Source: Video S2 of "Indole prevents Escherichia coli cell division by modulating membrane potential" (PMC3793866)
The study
The authors add indole, a small signalling molecule made by many bacteria, to Escherichia coli and study its effects on cell division, on the proteins that take part in division, and on the cell membrane.

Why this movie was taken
It follows MinD, part of the Min system that helps select the division site, in live cells exposed to indole. The strain is E. coli BW25113 ΔtnaA (tryptophanase gene deleted), carrying plasmid pFX9, which expresses GFP-MinD together with MinE from a lac promoter. Cells from an exponentially growing 37 °C culture were immobilised on an agarose-coated slide containing 5 mM indole. A separate movie shows cells without indole. Green is GFP-MinD fluorescence; there is a single fluorescence panel, with no separate marker for cell outlines. 34 frames cover 130.5 s of real time, so about 4 s per frame; no clock is printed. Scale bar 5 µm.

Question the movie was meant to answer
Where is GFP-MinD in cells exposed to 5 mM indole, and does its distribution change over time, and if so how?

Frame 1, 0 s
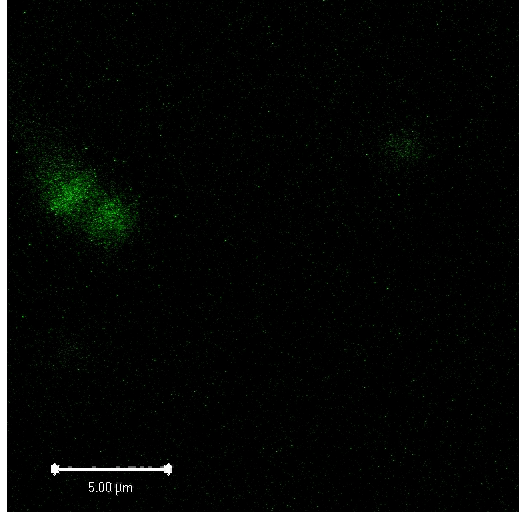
The Min system keeps the E. coli division ring away from the poles. In untreated cells, MinD-ATP dimerises and binds the inner membrane through a C-terminal amphipathic helix, recruiting MinC, which blocks FtsZ assembly. MinE then stimulates MinD's ATPase and releases it, and MinD recharges with ATP in the cytoplasm and rebinds at the opposite pole. This cycle sweeps MinD from pole to pole, typically within about a minute, so inhibition averages lowest at midcell. Deleting tnaA removes the cells' own indole production, so the 5 mM supplied in the agarose sets their exposure. Because MinD needs both ATP and a suitable membrane, and its binding is known to be sensitive to membrane potential, a membrane-active molecule could disturb the cycle; the movie tests whether it does.

At this moment GFP-MinD is concentrated in two neighbouring broad patches, each roughly 2 µm across and separated by a dimmer band, with weaker signal trailing from one of them. Two fainter patches elsewhere are probably cells with less reporter or out of focus. Without outlines, the bright pair could be two zones in one cell, the halves of a dividing cell, or adjoining ends of two cells. The diffuse, grainy signal does not separate membrane-bound from cytoplasmic MinD, and one frame cannot show whether MinD is oscillating.

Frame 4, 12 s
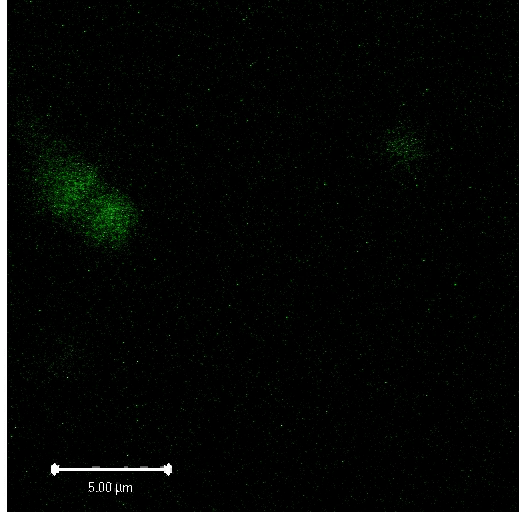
GFP-MinD is spreading out within the patch that has the trailing signal, with no transfer to its neighbour. For the first 8 s MinD is densest along the side facing the dim band, toward one end of that side, with about two thirds of it in that half. By 12 s the two halves are nearly equal. The shift runs across the patch, parallel to the dim band, and the trailing signal keeps about the same share. The neighbouring patch stays filled and becomes slightly brighter relative to it, so the two are now nearly matched.

One possibility is that MinE is releasing MinD from its starting end and the freed MinD-ATP is rebinding farther across the same patch. Another is that MinD is simply becoming more diffuse, perhaps because indole weakens its membrane attachment. The distant cell is not dimmer, so defocus alone explains the evening-out poorly.

In untreated cells carrying the same plasmid, MinD swaps poles in a full cycle of roughly 20-30 s, so 12 s is about half a cycle. A gain at the opposite end of this patch would favour cycling, while persistent even filling would favour disruption.

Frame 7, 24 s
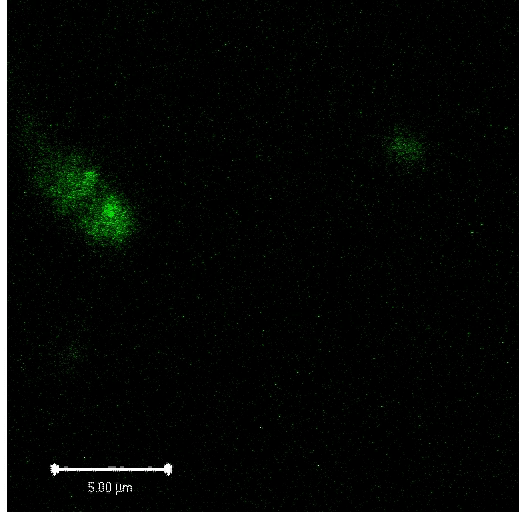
GFP-MinD is now concentrating on the far side of the patch with the trailing signal and gathering into compact foci. The end that was densest at the start has weakened, while the opposite end has gained: a small focus appears at its edge by 20 s and persists at 24 s, and about 60% of the MinD along the side facing the dim band now lies in that half. In the neighbouring patch MinD begins to concentrate by 16 s, and by 24 s this has sharpened into a bright spot roughly half a micrometre across. Both patches stay filled with diffuse MinD, and neither empties as the other fills.

MinD binding is cooperative, so molecules already on the membrane could recruit more and build such clusters. One end losing MinD as the other gains is what MinE-driven release and rebinding would produce, on a smaller scale than a polar swap. Indole may be favouring patchy binding by depolarising or disordering the membrane, and protein aggregation is also possible. A focus shift could sharpen pre-existing clusters, since the distant faint cell also looks slightly crisper, but it would not by itself move MinD between ends. Whether the foci stay put should separate clustering from cycling.

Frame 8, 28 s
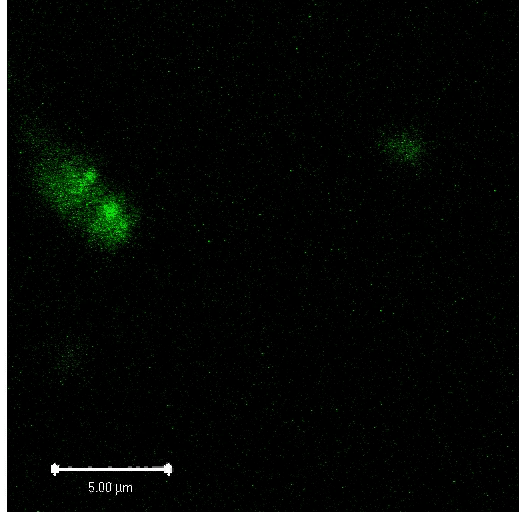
GFP-MinD is staying in its foci over these 4 s. The bright focus in the patch without the trailing signal, building since 16 s, keeps its position and looks slightly broader. The weaker focus at the neighbouring patch's edge, present since 20 s, also stays put, so MinD in that patch still favours the end opposite to where it started. Diffuse MinD still fills both patches, and neither empties.

Free cytoplasmic MinD would disperse from a half-micrometre spot in a fraction of a second, and even membrane-bound MinD, from diffusion rates measured elsewhere, would spread within about a second. Something must therefore be holding or replenishing these foci, probably cooperative binding at particular membrane sites, though aggregation would look the same. Their persistence makes a passing flicker unlikely, but a focus change that brought stable clusters into view remains possible. A normal polar cap also lingers for about this long, so 8 s in one place does not show that oscillation has stopped.

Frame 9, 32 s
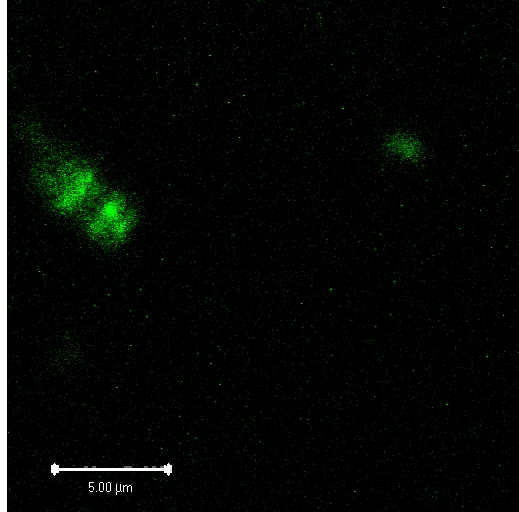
MinD is starting to move back across the patch with the trailing signal. Within 4 s its small edge focus has given way to a band nearly 2 µm long beside the dim band, because the end that was densest at the start has refilled while the edge end has not gained relative to the rest. The neighbouring patch keeps its focus in place, with a weaker concentration on the side away from the dim band.

The whole field brightens in this step: the trailing signal gains about as much as the patches, and the distant cell gains more. Improved focus therefore probably explains most of the extra brightness, and the added signal should not be read as MinD recruited from the cytoplasm. The change in where MinD lies is better supported, since the band's share of the pair's signal rises a little and its weight shifts toward one end. MinD-ATP could be rebinding there cooperatively after MinE-driven release.

The refilling end is where MinD was densest at the start, so this patch is partly meeting the test for cycling. Yet the neighbour neither empties nor loses its focus, so no swap between the patches is visible.

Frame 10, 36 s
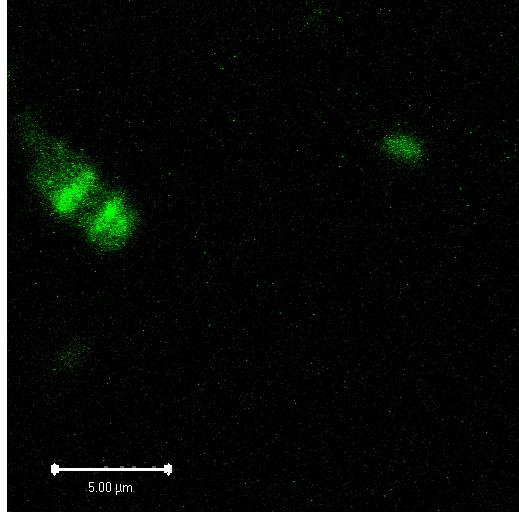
MinD is still crossing the band beside the dim zone, back toward the end where it was densest at the start. At 32 s the two halves of the band were nearly matched; now the starting end is the denser and the opposite end, which held the edge focus until 28 s, has thinned relative to it. This fits MinE stripping MinD from one stretch while MinD-ATP binds cooperatively in the other. The proteins are therefore not frozen in place.

The band also looks brighter and more sharply bounded, but so do the trailing signal, the neighbouring patch and the distant cells, so better focus probably accounts for that. The neighbouring patch keeps its main focus, now slightly elongated, while its weaker concentrations rearrange around it. It does not empty as the band shifts, so the two patches are still not trading MinD.

At about 2 µm, the band is roughly twice as long as an untreated cell in the companion movie is wide. It may run along a cell lying parallel to the dim zone, or cross more than one cell, in which case the shift is redistribution between the ends of that cell. One direction of travel does not yet establish an oscillation.

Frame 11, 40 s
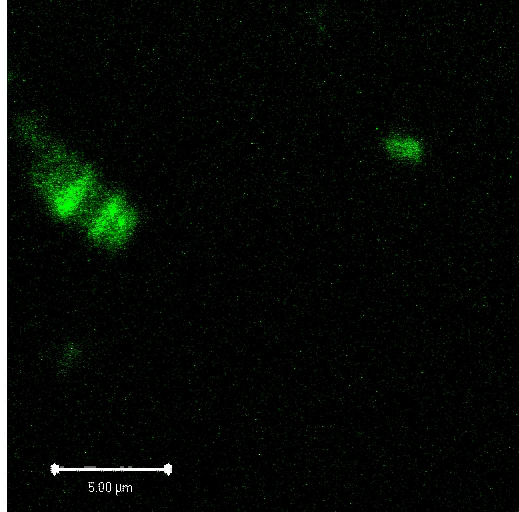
MinD has returned to the end of the band where it was densest at the start. Its densest part has kept moving in the same direction and now about 64% of the band's MinD lies in that half, while the opposite end has thinned. MinD favoured this end at 0-8 s, the other at 20-28 s and this one again at 40 s, so it has made one to-and-fro across the patch in roughly 40 s. Because one end gains as the other fades, a focus change alone explains it poorly, although the field is again slightly brighter. MinE-driven release with cooperative rebinding is more likely; lateral movement of a cluster or a rocking cell would look similar.

In the neighbouring patch, the main focus stays in place but stands out less. MinD is now shared with a small second focus on the side away from the dim band and a broader concentration nearer it. Some MinD has probably left the first focus, which argues against a fully inert aggregate.

The return is what an oscillation confined to this patch would give, but one cycle cannot establish a period. Both patches remain filled, without a visible swap between them.

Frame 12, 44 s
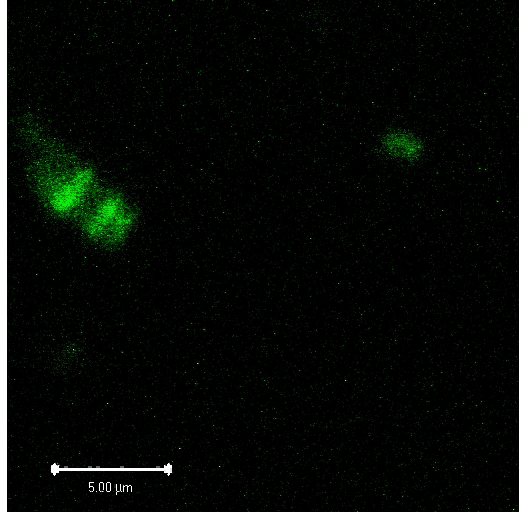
MinD holds its position over these 4 s, and the directional shift along the band has stalled. Its densest part stays at the end reached by 40 s, while the opposite end, which had thinned, is partly refilled. The band is therefore slightly more even, neither cleared nor clearly reversed, as expected if MinD-ATP keeps exchanging along a persistent membrane-bound zone.

In the neighbouring patch, MinD keeps its main focus, but the small second focus away from the dim band has dissolved into diffuse signal. That focus was short-lived, so it was probably a loose cluster rather than a stable aggregate. The distant cells also dim and the whole field moves slightly, so a focus change could explain some of the softening.

MinD has now filled both patches for 44 s without a visible swap between them, about two cycles of the untreated cells. The two patches are therefore unlikely to be the poles of one normally oscillating cell, while a slower movement confined to the banded patch is still possible.

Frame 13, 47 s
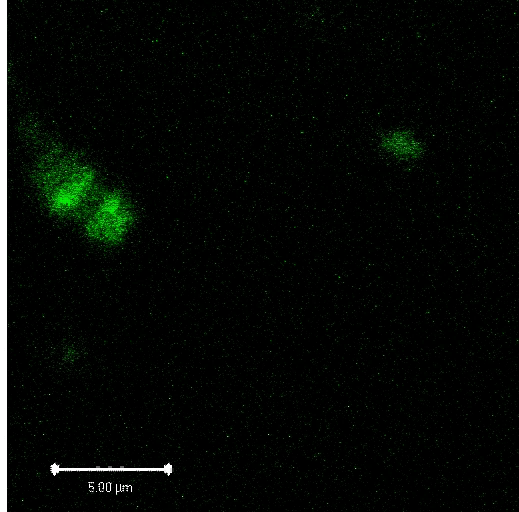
MinD is starting to loosen from the band next to the dim zone. The band has thinned, leaving its densest part as a compact spot near the end that was already strongest, but that end's lead over the opposite end is shrinking. The diffuse pool on the trailing side of the same patch is at most slightly fuller. The distant cell is about as bright as before, so defocus alone explains this poorly. MinE is probably releasing some MinD from the dense end, which then spreads locally, although weakened membrane attachment would look much the same.

In the neighbouring patch, MinD keeps its main focus near the dim band, while the rest fills in more evenly and the darker gaps seen at 44 s become less distinct. This patch gains little overall, so a transfer from the band is not evident.

Loss from the end that had just gathered MinD is the direction a cycle within the patch would take, but one small step is also within ordinary fluctuation. No zone has emptied and no new polar cap has formed.

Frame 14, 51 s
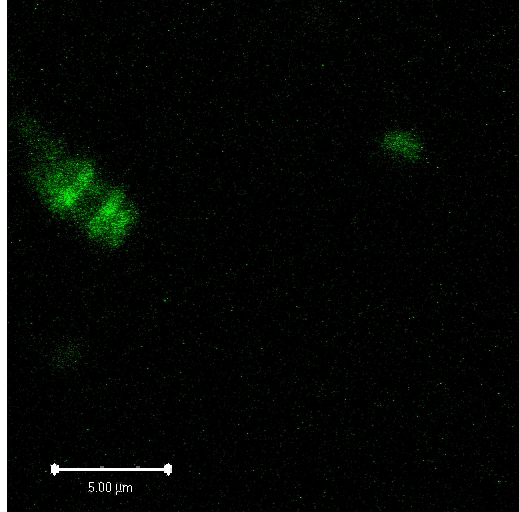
MinD continues to leave the end of the band it had favoured since about 36 s. The compact spot there has shrunk and dimmed while the opposite end has gained a little, so the two ends are now nearly matched, and diffuse MinD is a little more evident on the trailing side. The distant cell is about as bright as before, so this second step in the same direction is more likely release and rebinding across the patch than defocus.

In the neighbouring patch, MinD extends its focus into a short band facing the dim zone, and darker gaps reappear behind it. MinD there is probably binding cooperatively alongside the existing focus, drawing on that patch's own diffuse pool. The two patches keep almost the same shares of the signal, so exchange between them is not evident. MinD is redistributing within each patch, still without a swap between them after 51 s.

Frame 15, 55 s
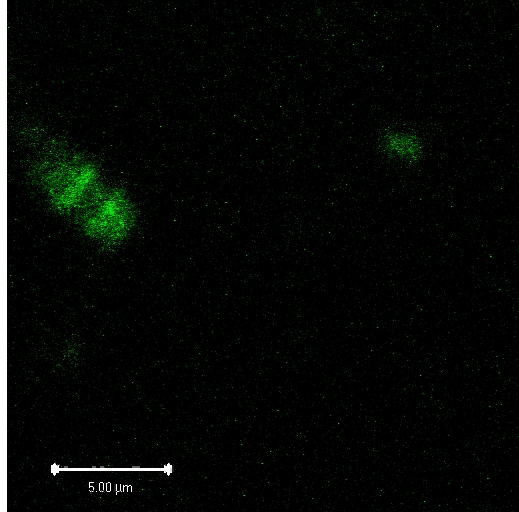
MinD has crossed the band beside the dim zone again. The compact spot at the first end, still present at 51 s, has dissolved, and the densest part now lies toward the opposite end, about a micrometre away. A distant cell is slightly dimmer, so defocus may have softened the spot, but it would not readily strengthen the other end. MinE-driven release with cooperative rebinding along the same stretch of membrane is the likelier cause, and it shows that the spot was not a fixed aggregate.

In the neighbouring patch, the short band has shrunk to a focus at its long-held site, while diffuse MinD fills the darker gaps. That site probably keeps favouring MinD binding as molecules exchange around it.

This is the second time MinD has left the first end for the other: it did so between 8 and 20 s, returned by 40 s, and has now left again. Repeated travel in both directions favours a confined back-and-forth movement over a single fluctuation, though its regularity is not yet clear. Both patches remain filled, so MinD is not sweeping from one patch to the other.

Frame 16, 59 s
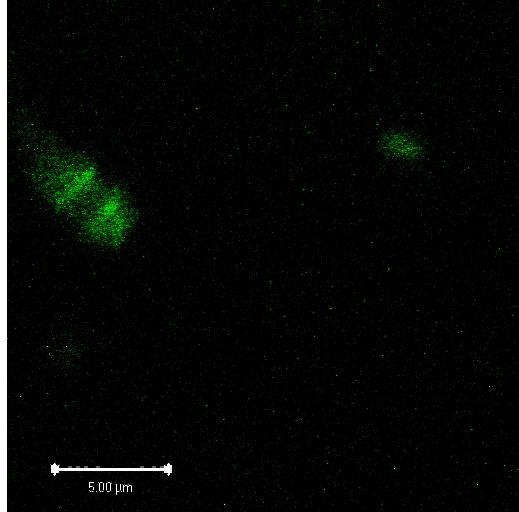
MinD largely keeps its arrangement over these 4 s. In the patch with the trailing signal, the band remains densest toward the end it had shifted to by 55 s and leans there a little more strongly, with about 60% of its MinD in that half. The shift was therefore not a single-frame flicker. The band's other end is softer, but it has not cleared. The neighbouring patch keeps its main focus at the same site, a little broader, while diffuse MinD persists around it. The whole pair is dimmer, so slight defocus may explain some of the softening.

MinD is probably still exchanging between these membrane zones and a diffuse pool, with cooperative rebinding renewing the same places. This end was also favoured at 20-28 s, about 35 s earlier, so the banded patch is revisiting an earlier state. Nearly a minute has passed, more than two cycles of the untreated cells, and neither patch has emptied. The two patches are thus not exchanging MinD as normal poles do, although a weaker oscillation within the banded patch is increasingly plausible.

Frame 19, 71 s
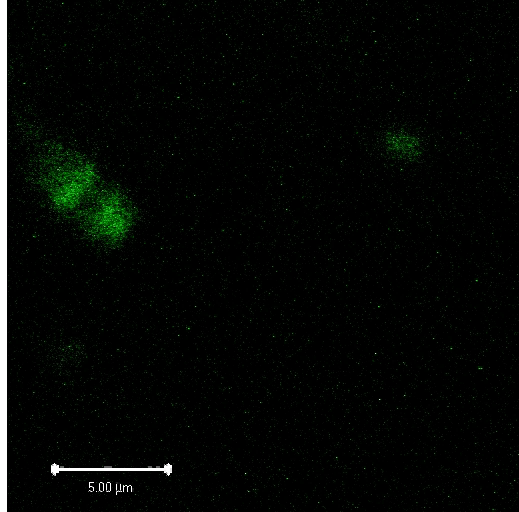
MinD dwells at one end of the band and then starts back. Through 63 and 67 s the band stays denser toward the end it reached by 55 s; by 71 s that end has weakened, the other has gained, and MinD is centred on the band with the two halves nearly equal. This is about the same halfway state as at 32 s, again on the way toward the end that was densest at 0-8 and 40 s. MinE-driven release and cooperative rebinding would explain the exchange, and it could be a small back-and-forth oscillation confined to this patch.

In the neighbouring patch, the focus stands out less at 63 s, sharpens by 67 s, and by 71 s is a broader concentration. Its densest point nevertheless keeps nearly the same position, so the membrane site persists while the amount of MinD clustered there varies.

The dim zone is distinct and both patches stay filled. After 71 s, MinD moves across one patch without a visible sweep between the two.

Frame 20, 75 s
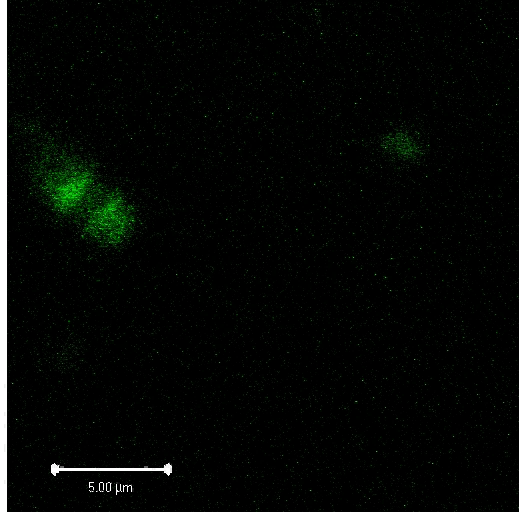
MinD is still moving across the band beside the dim zone, toward the end that was densest at 0-8 and 40 s. At 71 s the two halves were nearly equal; by 75 s the band's centre is bright and the half on that side has pulled ahead, while the end favoured from 55 to 67 s thins further. The trailing side keeps its share, so the gain probably comes from MinD released within the band and rebinding cooperatively nearby. The distant cell is no brighter, so better focus explains this poorly.

In the neighbouring patch, MinD becomes more evenly spread than at 71 s, with a short streak at the site of the long-held focus. It loses a little of its share of the pair's signal, but far too little for a swap between the patches.

The direction and timing continue the earlier to-and-fro: 36 s, one step from the end, looked much the same about 40 s ago. That supports a confined oscillation in this patch. Neither patch empties.

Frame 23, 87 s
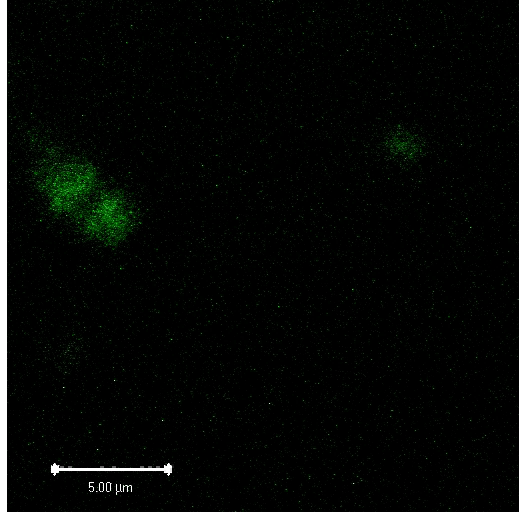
MinD completes its return to the first end of the band, then leaves it again. By 79 s about 63% of the band's MinD lies in that half and the opposite end has thinned. It stays there at 83 s, and by 87 s MinD has spread across the patch and slightly toward its trailing side, leaving the two halves equal. MinE-driven release is probably now outpacing rebinding at the end that had gathered MinD.

MinD has been densest at this end at about 4, 40 and 79 s, and at the opposite end in between. The spacing is close to regular, so an oscillation across this patch with a period near 40 s fits better than irregular clustering. It is slower than the roughly 20-30 s of untreated cells in the companion movie, and shallower, since neither end empties.

The neighbouring patch stays broadly filled, with its modest concentration near the same site, and does not gain what the band loses. The pair and the distant cell dim slowly, so photobleaching or defocus may contribute, but fading alone would not move MinD between ends.

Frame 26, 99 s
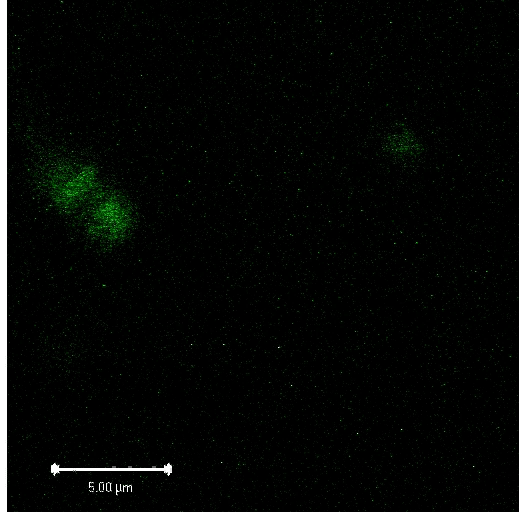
MinD is gathering toward the other end of the band. It is evenly spread at 91 s, leans slightly to the far half by 95 s, and by 99 s forms a narrow band from the patch's middle to the end favoured at 20-28 and 55-67 s, while the first end and the trailing side thin. Released MinD-ATP is probably rebinding cooperatively there, so that stretch of membrane can still bind MinD. The distant cells are no brighter, so improved focus explains this poorly.

In the neighbouring patch, MinD keeps a concentration at its long-favoured site through 91 and 95 s, broader by 99 s. It neither empties nor clearly supplies the band.

The move continues the to-and-fro across this patch: MinD was at the first end at 79-83 s and is again heading for the opposite one. The crossing is slower and weaker than the one between 44 and 55 s, so the timing is not perfectly regular, and dimmer signal makes it harder to measure.

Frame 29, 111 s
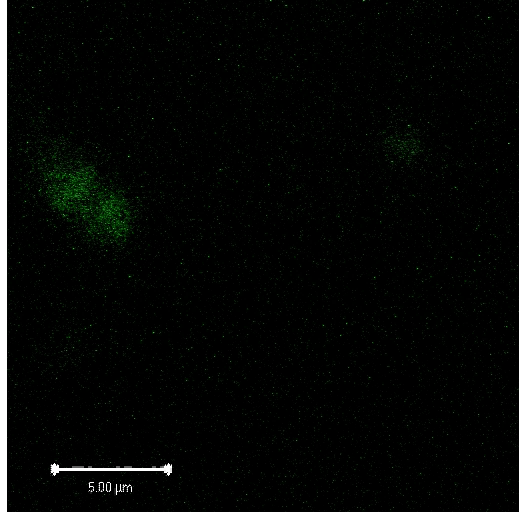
MinD finishes crossing to the far end of the band, then starts back. It leans that way at 103 s, and by 107 s about 62% of the band's MinD lies in that half, with a small focus at the same edge where one sat at 20-28 s. By 111 s the first end has refilled and the two halves are equal again. MinE-driven release and rebinding within the patch would explain the alternation.

The neighbouring patch loses contrast by 103 s, regains a weak streak at its usual site at 107 s, and is then diffuse and dimmer than its partner. The whole field has been fading: the pair and the distant cell have lost about a third of their signal since 91 s. Defocus or bleaching probably explains the overall loss and some of the smoothing, but not the change of ends.

The far end has now been favoured around 24, 59 and 107 s. The last interval is longer than the first, so the oscillation is only roughly regular. No new polar cap forms in the neighbouring patch.

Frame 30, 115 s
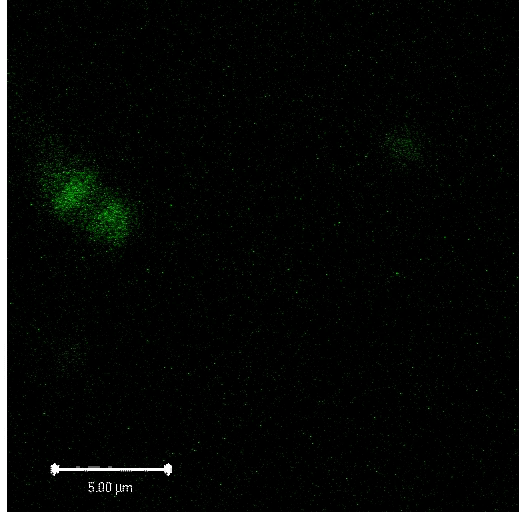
MinD is crossing back toward the first end of the band within 4 s. At 111 s the two halves were equal; by 115 s the band runs from the patch's middle toward the end that was densest at 0-8, 40 and 79 s, while the opposite end and the trailing side have thinned. MinD-ATP is probably being recruited cooperatively from those local pools. In the neighbouring patch, MinD gathers into a broad central concentration, and the dim zone between the two is distinct again.

Both patches brighten, the banded one more, while the trailing signal is unchanged and the distant cell gains only slightly. The recovery means that bleaching cannot have caused most of the dimming at 111 s. Local refocusing or tilt could make both patches brighten together, but it would not readily shift the band toward one end.

The step falls where the earlier to-and-fro would place it, about 39 s after MinD was last at this stage. The two patches again do not alternate, as the two poles of one oscillating cell would.

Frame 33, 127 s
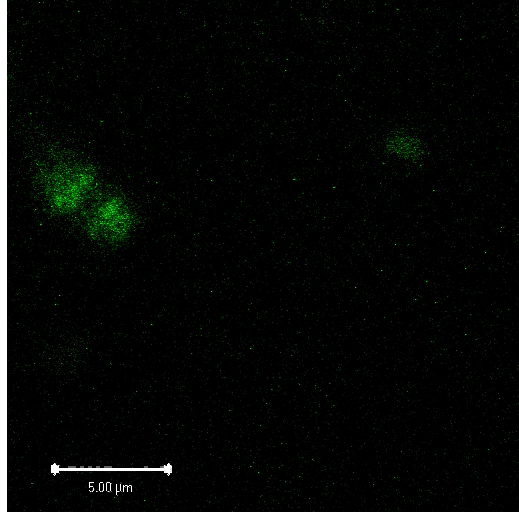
MinD reaches the first end of the band once more, then begins to even out. By 119 s about 62% of the band's MinD is in that half, while the neighbouring patch stays diffuse. At 123 s the band is softer, and at 127 s MinD lines most of the side facing the dim zone with only a slight lean, and the neighbour regains a concentration at its usual site. The distant cell brightens strongly at 127 s, so refocusing probably explains much of that joint gain.

MinD has now been densest at this end at about 4, 40, 79 and 119 s, and at the opposite end in between. In this patch, then, MinD still oscillates over about a micrometre with a period near 40 s, probably by MinE-driven release and cooperative rebinding, although slow rocking of the cell could mimic part of it.

Over 127 s neither patch empties into the other, so a sweep between the patches is absent. Untreated cells carrying the same plasmid shift most of their MinD from pole to pole every 20-30 s, so the movement here is slower and shallower. Indole acts as a proton ionophore at 3-5 mM (PMC3973702), and lost membrane potential could weaken MinD's attachment; this movie does not measure that.

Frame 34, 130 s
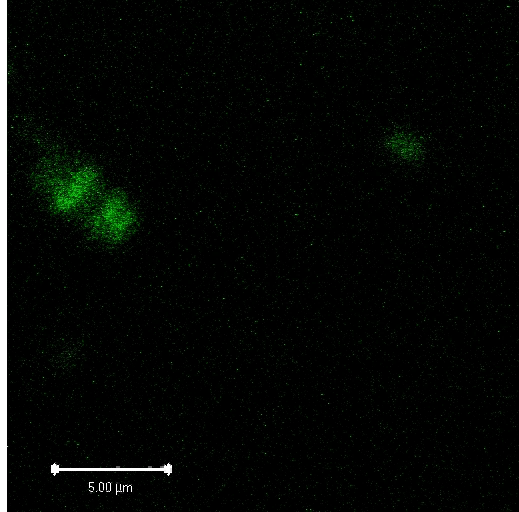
MinD ends the movie spread along the whole band, partway between its two ends. Within 4 s the band facing the dim zone sharpens along almost its full 2 µm, its two halves nearly equal, while the trailing side of that patch thins, so some MinD-ATP may have been drawn from that local pool. Most of the added brightness is probably focus, since the trailing tail and the distant cell brighten as well. In the neighbouring patch, MinD spreads around its long-favoured site into a broader central concentration, and the patch stays filled.

This even state follows the dense first end at 119 s, as at 51 s after 40 s and at 87 s after 79 s, so the last frames fit the to-and-fro of about 40 s. Over 130 s the two patches never alternate with each other, whereas the two ends of the band do, incompletely.

Binding and release therefore appear to continue. If the banded patch is a cell lying across the pair, its MinD is still moving between poles; if both patches belong to one cell, the movement along that cell is lost and only a crosswise one remains. Without outlines this cannot be settled, and the other cells are too faint to judge.

